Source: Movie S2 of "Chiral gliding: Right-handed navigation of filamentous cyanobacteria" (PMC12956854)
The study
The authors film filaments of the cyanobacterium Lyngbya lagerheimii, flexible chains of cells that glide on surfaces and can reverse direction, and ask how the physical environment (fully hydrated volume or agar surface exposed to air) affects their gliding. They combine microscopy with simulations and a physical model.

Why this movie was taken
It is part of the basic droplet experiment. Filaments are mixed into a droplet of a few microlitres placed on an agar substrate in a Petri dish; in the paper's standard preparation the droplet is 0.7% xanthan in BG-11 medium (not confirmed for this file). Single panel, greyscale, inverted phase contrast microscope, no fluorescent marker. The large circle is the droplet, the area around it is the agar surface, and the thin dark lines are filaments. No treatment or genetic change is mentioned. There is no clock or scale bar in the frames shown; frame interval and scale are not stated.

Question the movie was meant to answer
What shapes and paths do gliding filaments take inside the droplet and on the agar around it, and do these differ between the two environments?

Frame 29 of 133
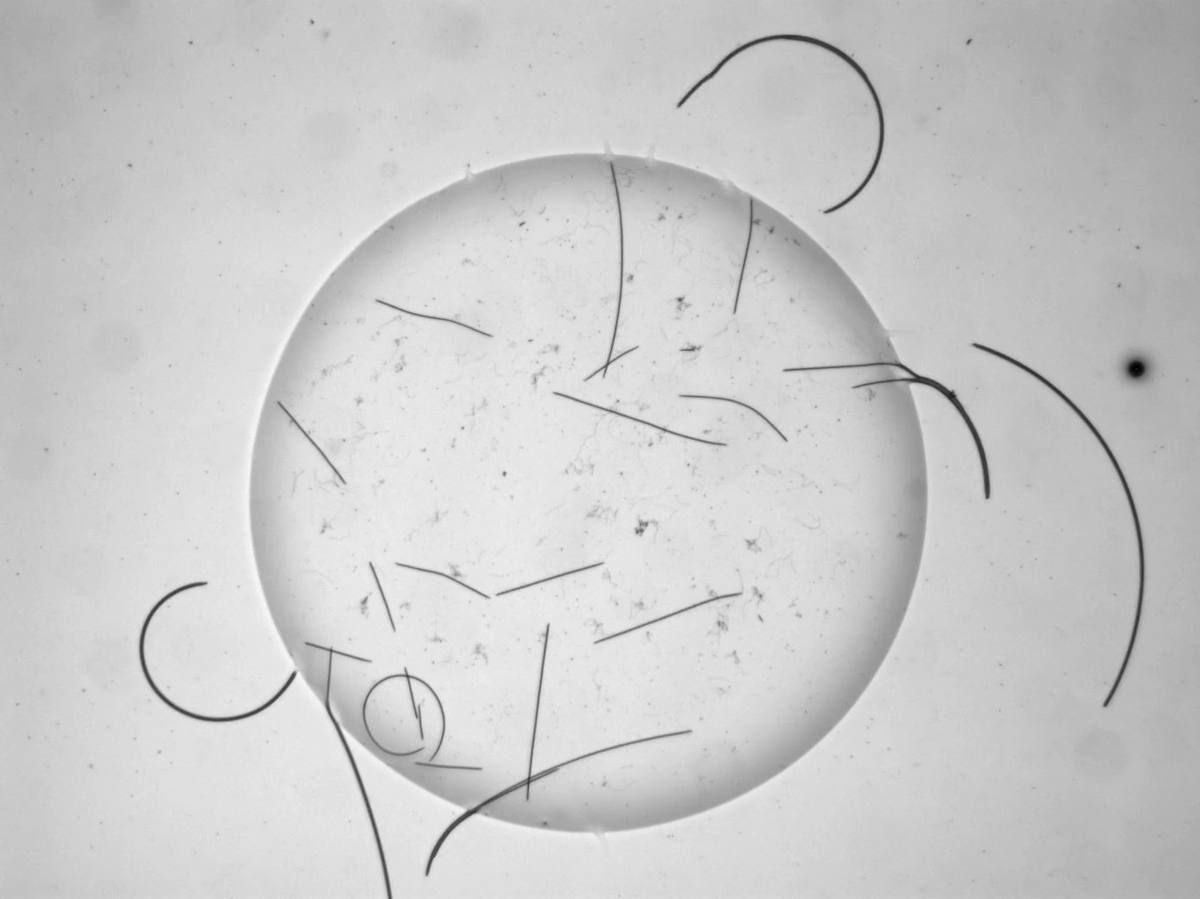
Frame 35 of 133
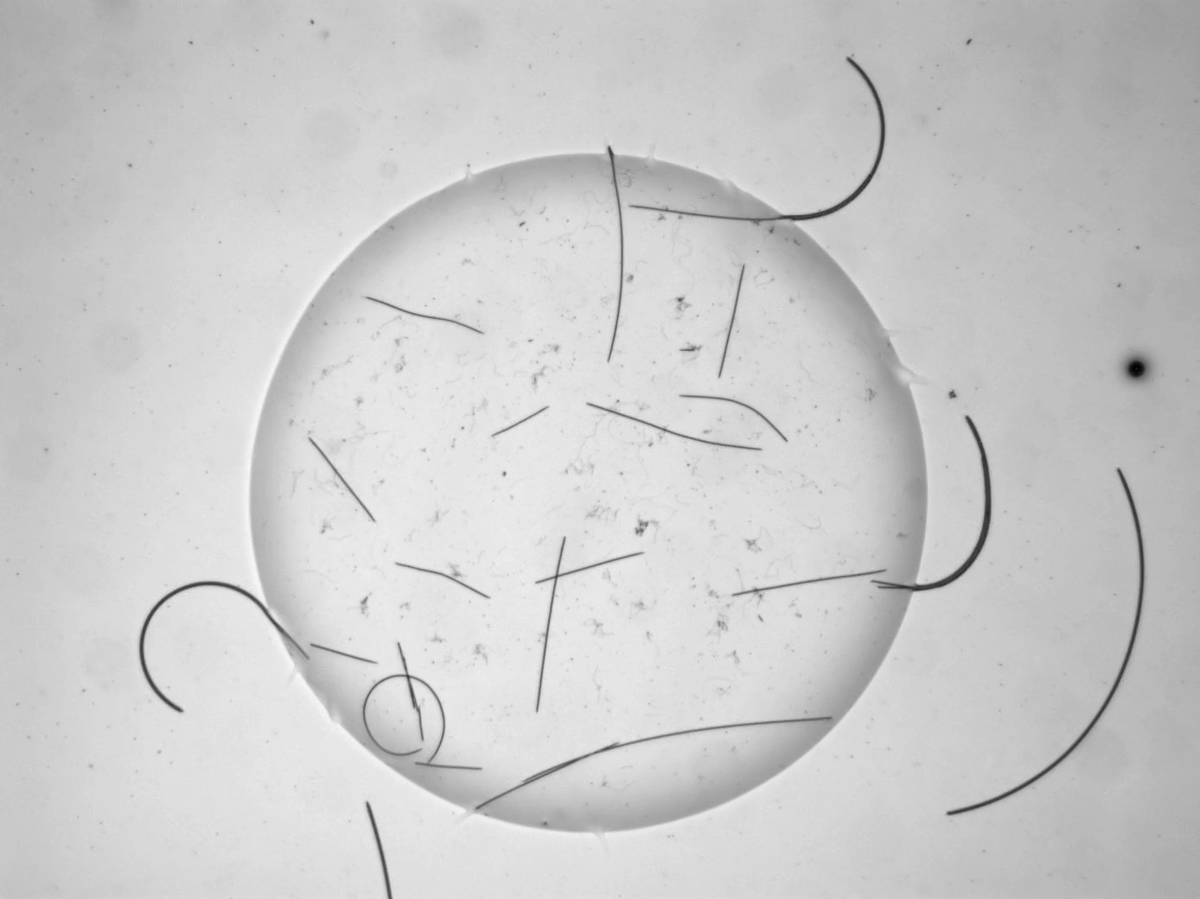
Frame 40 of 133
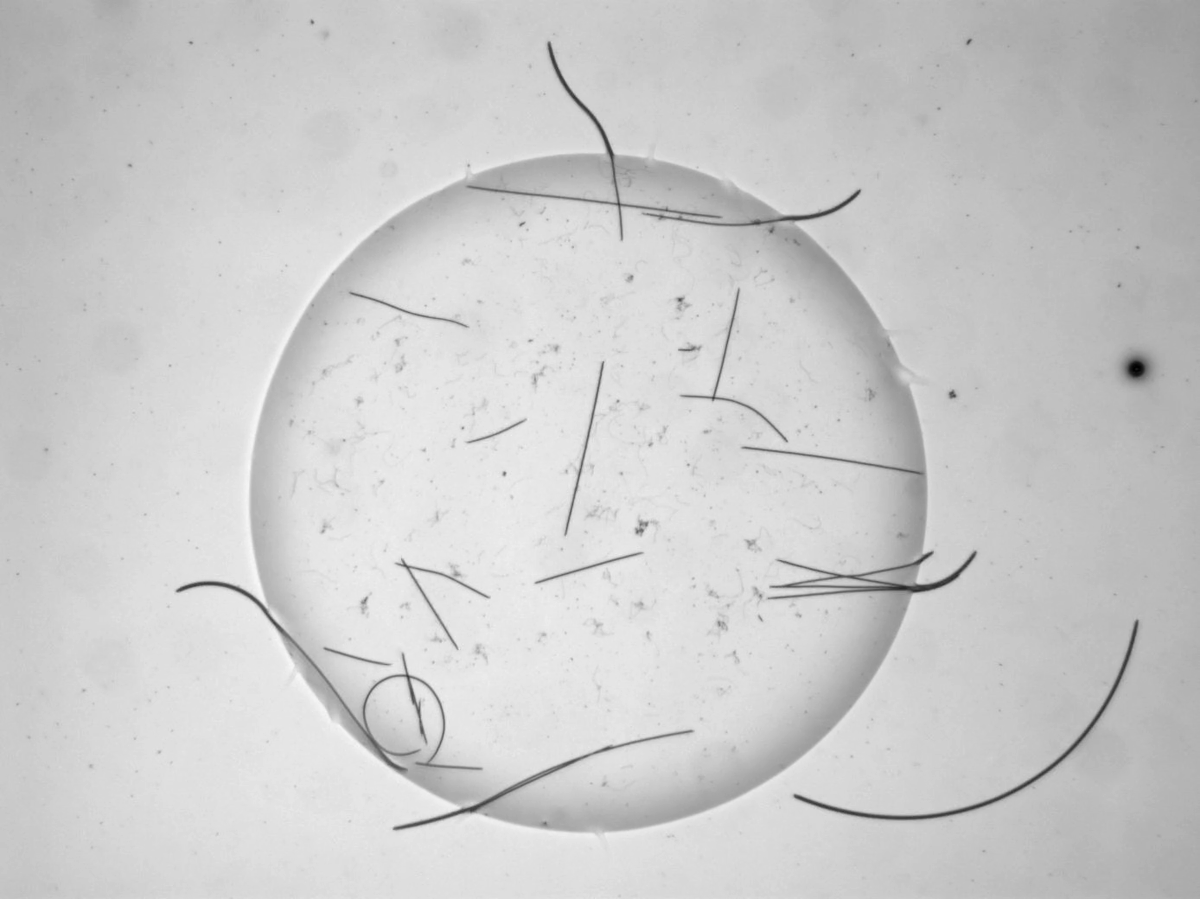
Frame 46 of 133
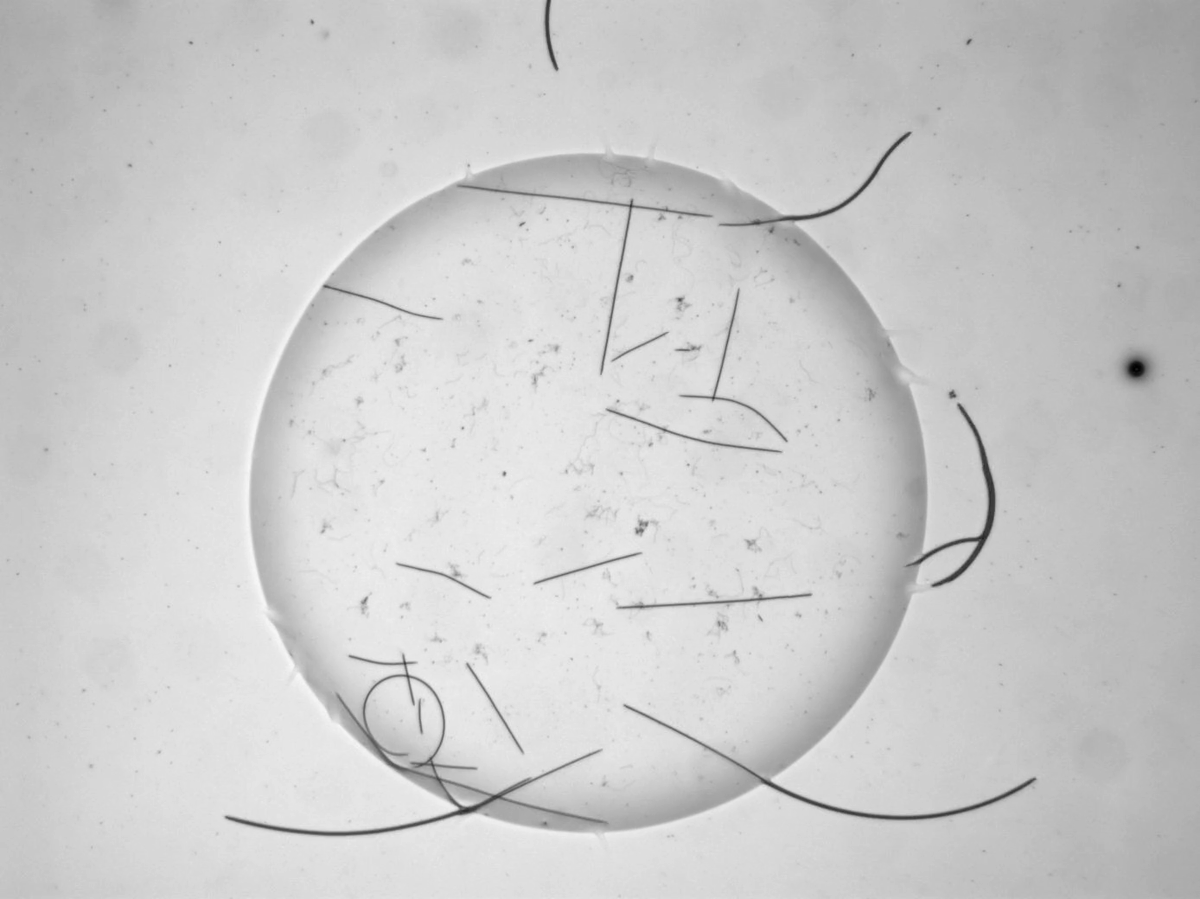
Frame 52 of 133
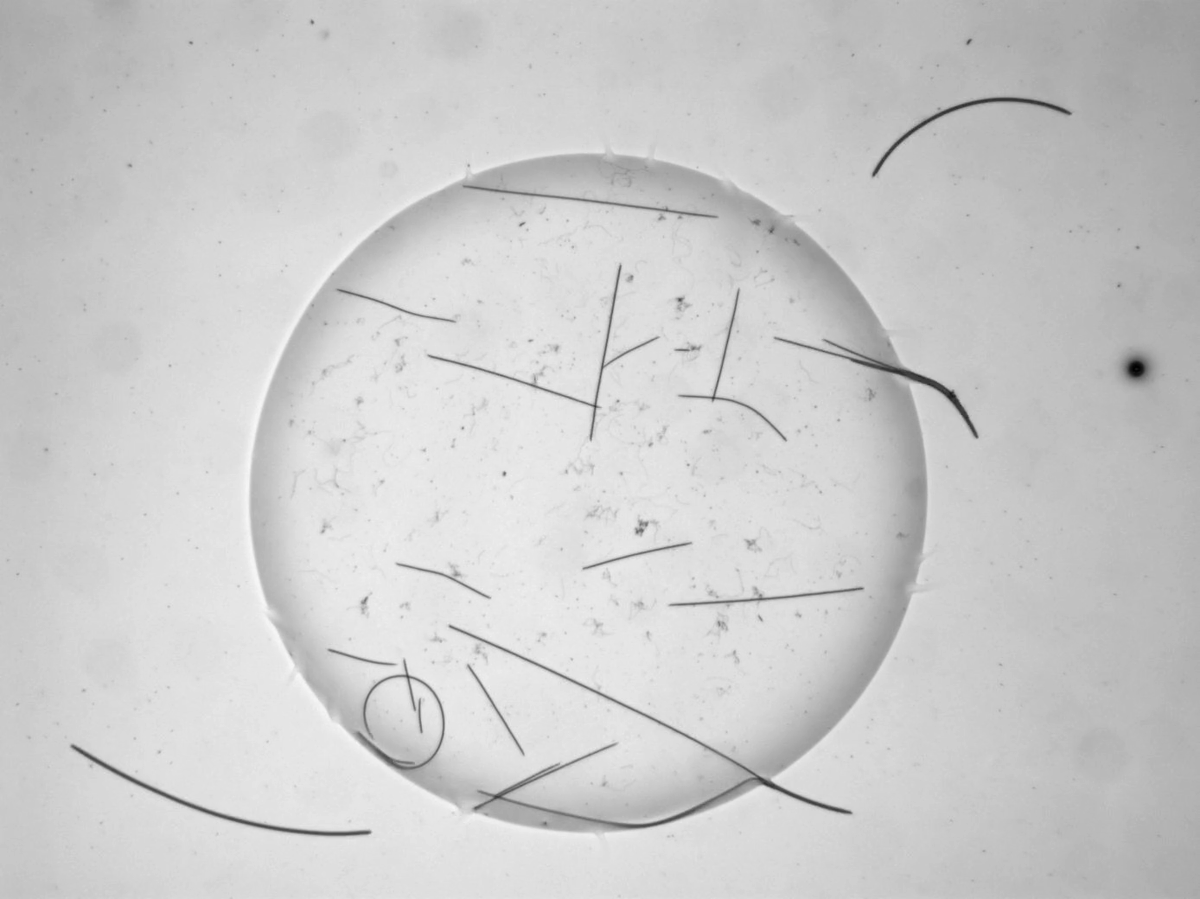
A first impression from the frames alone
Filaments also retrace their paths precisely inside the liquid, beyond one body length. Seen: the short upper-right filament glides inward along a curve by about two body lengths (frames 65–80), rests bent until about frame 103, then goes back along the same curve. At frame 117 its position and tilt almost match frame 65, and frame 114 almost matches frame 69. The oblique filament at frame 69 lies almost exactly where it lay at frames 29 and 34, after visits to the right and left sides of the droplet. The upright filament repeats nearly the same chord over several crossings. Inference: a body's own bend stores only one body length, so return over a longer route suggests a lasting cue, such as slime on the agar floor or a channel in a structured medium. The notes place track memory mainly on agar and use the coiled filament to argue that liquid does not bind filaments to old paths. Both may be true if memory is weak and can be left. The upright filament shifts off its chord after its last top turn (frames 125–133). Simple straight motion could explain much of the upright case, but less of the curved ones.

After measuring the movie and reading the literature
Gliding filaments retrace curved paths inside a droplet
In one wet droplet, three of five examined thread-like gliding bacteria went back along their own earlier path after reversing, to within a fraction of a pixel, further than their own body could remember in at least one clearly curved case, before leaving it.

The cause of this behaviour is untested: no stain, focus height, xanthan-free droplet or second droplet is available. What is seen is the geometry of five chosen filaments in one droplet.

Lyngbya filaments reverse often, and on air-exposed agar the authors report that a reversed filament backtracks its slime trace. Inside the wet droplet they say only that filaments are mainly straight, and their simulation puts slime outside it.

Three of five filaments retrace closely. The clearest is a short filament that glides inwards along a curve, rests, and returns. Its return lies within about 0.3 px of the outward path (within 0.07 px on one template, up to 0.24 px on another) for about 190 px beyond its resting body, or 1.7 body lengths. Straight continuation would miss by 44 px or more after 200 px, constant curvature by 18 px or more. Its bend changes along the way, so the shape belongs to the place. It turned right going out and left coming back.

The oblique filament's first return is mostly within 0.03 px, with outliers, for about 0.8 body length beyond its body; nulls miss by 13-29 px. Its next pass stays within 0.3 px, then departs to 6.7 px, and there constant curvature alone would nearly do. The upright filament repeats three passes within 0.05 px, but a straight line would come within 2.6 px. So only two of five filaments discriminate.

Against generality, the short filament changes line and the horizontal one drifts off soon after leaving its resting place. All three retracers eventually leave a track. The memory is exact while it holds, but not binding.

The simplest account is a track made by the filament: slime or a sheath on the agar floor, or a slot in gel. No residue is visible, in an uncalibrated test. A groove already present is a weaker rival. The Petri-dish film is a weak contrast: the filament tilts by about 17 deg but never goes back far enough to test memory. None of five other movies gives an independent repeat.

The source paper displays in-droplet trails in yellow without discussing retracing there; Fig 3, Fig 4 and some SI images were not opened. The principle is known: Phormidium sheaths guide repeated movement along curved trails and Fluctiforma keeps to tracks under agar. What remains new is the measurement inside a wetted droplet. If it holds in more droplets, track following is not restricted to air-exposed agar, and the model's slime-free droplet is a simplification.

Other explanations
1. Memory-free straight motion: fails for curved and first oblique return; sufficient to 2.6 px for the upright. Whole explanation <5%.
2. Fixed body curvature: fails for curved and first oblique return; adequate to about 3 px for the second oblique return. <5%.
3. Body stores its path: covers one body length only; curved goes 1.7 and oblique about 0.8 body lengths further. It does explain the matching upright passes 38-48 and 49-64 near the top turn, and its 2-px matches at s=130-180 lie mostly within the body. <5% as the whole.
4. External guide already present (groove or fold in agar, structure in gel): not excluded; about 12%. The changed lines of single filaments and free crossings by others count mildly against it.
5. Artefact (drift, repeated frames, template bias): drift at most 0.1 px, no identical frames, templates can and do show departures of 2-12 px. About 1%.

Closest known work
Nearest: PMC4284469 (opened in passages): Phormidium on agar; a sheath, once formed, guides the filament so repeated back-and-forth movement does not normally change the trail even when curved. Same principle; differs by species and by agar culture.
PMC12286601 (opened in passages): Fluctiforma under agar is mostly confined to phase-visible tracks, less well-defined on glass, with tubular slime. Same principle; differs by confinement under agar.
PMC12956854 (source, opened): same species, backtracking on air-exposed agar.
PMC11178357, PMC11499643 (opened in passages): submerged gliding; no retracing in the passages returned.
PMC10547550 (not opened; opening seen): diatoms run faster on existing trails.
Left as new: a measurement of retracing, and of later departure, inside a wetted droplet for this species.

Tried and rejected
Visible residue on the curved track: none, test uncalibrated. Repeats in S5: 3 of 4 templates unusable, 1 compatible only. Agar arc as positive control: mostly the outward pass, not used. 'Straight' null for the oblique-left template (33-172 px) looks wrong beside constant curvature of at most about 3 px; discarded. Frame-to-minute conversion from Fig 2A: inconsistent, dropped. My first draft overstated the curved retrace (two body lengths, 0.1 px) and the free sideways swing in S1; both are narrowed here.

